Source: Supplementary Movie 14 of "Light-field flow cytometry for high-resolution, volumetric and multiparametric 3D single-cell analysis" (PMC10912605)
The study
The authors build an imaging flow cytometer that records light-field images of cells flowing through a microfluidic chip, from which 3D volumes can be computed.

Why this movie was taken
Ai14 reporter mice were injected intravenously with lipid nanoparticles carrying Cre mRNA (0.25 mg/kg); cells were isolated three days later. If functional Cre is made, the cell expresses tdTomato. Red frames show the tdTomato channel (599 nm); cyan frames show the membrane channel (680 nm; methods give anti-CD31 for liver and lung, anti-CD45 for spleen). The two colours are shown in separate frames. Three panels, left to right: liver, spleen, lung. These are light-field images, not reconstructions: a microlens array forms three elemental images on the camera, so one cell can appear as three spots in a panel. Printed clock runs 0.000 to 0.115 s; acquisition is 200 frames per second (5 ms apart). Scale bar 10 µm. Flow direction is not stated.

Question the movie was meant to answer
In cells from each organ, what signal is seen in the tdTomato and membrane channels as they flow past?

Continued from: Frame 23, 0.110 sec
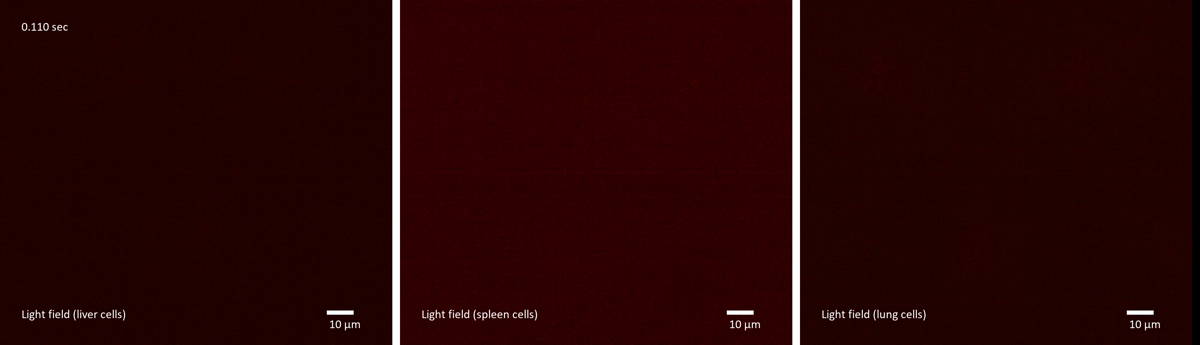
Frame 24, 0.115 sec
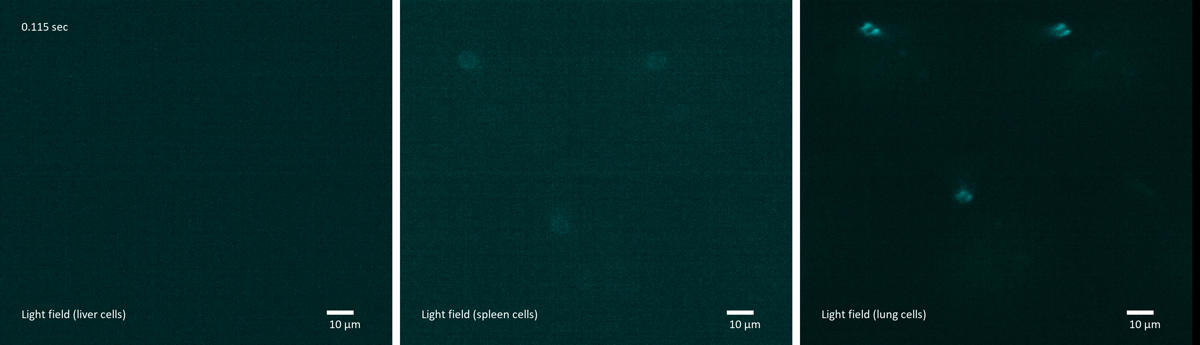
The lung stream now delivers a small, strongly CD31-bearing body, about 7 by 5 µm, whose label is split into two or three bright patches around dimmer gaps in all three views. A rounded endothelial cell whose CD31 has clustered after its junctions were broken would look like this, but so would a few platelets stuck together, and the size does not separate them. Two much smaller CD31-bearing specks accompany it, probably platelets or fragments, while the broad haze is the same stationary background as before.

The spleen delivers one more leukocyte, about 8 µm across and probably a lymphocyte, with weak, fairly even CD45, and a second, much fainter body near the limit of detection. The liver stream shows no CD31-bearing cell.

None of these new arrivals had convincing tdTomato 5 ms earlier, when they may still have been upstream, so their recombination is untested at this point. Functional Cre delivery is so far convincing only in two liver cells, probably endothelial. The lung has contributed marker-bearing provisional negatives, and the spleen a few leukocytes with barely detectable tdTomato-channel signal, not proof that delivery failed there.

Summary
Cells from LNP-treated Ai14 mice make tdTomato only if Cre mRNA escaped the endosome, was translated, and Cre excised the stop cassette. That happened before imaging, so changes over the recording, whose clock runs on to 0.205 s, reflect cells flowing past.

A liver cell with CD31-channel signal at 0.005 s reappears with tdTomato filling a 9 µm body at 0.010 s, shows a broken CD31 ring at 0.015 s and is nearly gone by 0.020 s. A second liver cell is faint in CD31 at 0.065 s, tdTomato-positive at 0.070 s and clearly CD31-positive at 0.075 s. Matching shifts in all three views, near 3.6 and 5 mm/s, support one cell in each sequence.

Up to 0.115 s the spleen delivers weakly CD45-bearing leukocytes, three of them with a barely detectable tdTomato-channel trace moving with them (0.030, 0.050, 0.090 s). The lung delivers CD31-bearing cells and smaller bodies without convincing tdTomato. Clear positives follow: a lung cell at 0.120 s, spleen bodies at 0.150 and 0.190 s, and a third liver cell at 0.180 s.

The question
Both signals are seen in all three organs, each pairing resting on neighbouring frames 5 ms apart. In liver, three tdTomato-filled cells (0.010, 0.070, 0.180 s) match CD31 images. In lung, the 0.120 s cell is probably the one with patchy CD31 at 0.125 s, at the same depth but 33 µm on, faster than other cells, so the link is less sure. In spleen, tdTomato at 0.150 and 0.190 s is followed by CD45 at 0.155 (faint) and 0.195 s, 25 and 17 µm further on. Many CD45- or CD31-bearing cells show no clear tdTomato, but these negatives are provisional, since cells move about 16-33 µm between channels and dim reporter could be missed. Bright images leave faint carry-over at the same place in the next frame, and the lung's membrane haze is stationary background; neither is a cell. Display levels differ between panels and frames, and a handful of positives cannot rank the organs.

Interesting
1. The three transfected liver cells are about 8-10 µm with CD31-channel signal, suggesting endothelial rather than hepatocyte delivery. Moderate confidence: in other work hepatocytes translate LNP mRNA far better than Kupffer cells, despite similar uptake [PMC11884593], so hepatocytes may simply be missing from the preparation. CD31-bright liver endothelium can also carry adhering Kupffer-cell membrane [PMC6175317], and tdTomato spillover is possible. Test with single-stain controls, LYVE1 or stabilin-2, F4/80 and albumin, plus liver sections.

2. The spleen's 0.190 s tdTomato body is about 7 µm, but the CD45-bearing object 5 ms later is lumpy and about 12 µm. A positive cell in a clump, or a phagocyte holding tdTomato-bearing material, would give this, and the second would not mean Cre acted in that leukocyte. The very weak moving traces elsewhere in spleen may be autofluorescence, spillover or little reporter. Test with uninjected Ai14 spleen, F4/80 and a doublet dye, and reconstructed volumes.

3. Lung CD31 is patchy, in bodies without tdTomato (0.085, 0.115 s) and in the probable positive (0.125 s). It may be junctional CD31 left clustered after dissociation, folded membrane or attached platelets; defocused beads also give broken rings in this instrument, so rims need volumes to confirm. Test with VE-cadherin and CD41 and gentler dissociation.

4. CD31-bearing bodies of about 3-5 µm recur in the lung stream (0.035, 0.045, 0.065, 0.075 s). Platelets or endothelial fragments could be miscounted as reporter-negative cells, biasing lung delivery downward. Their small size is fairly secure, their identity is not. Test with CD41, a nuclear dye and a viability dye, and recount only nucleated cells.

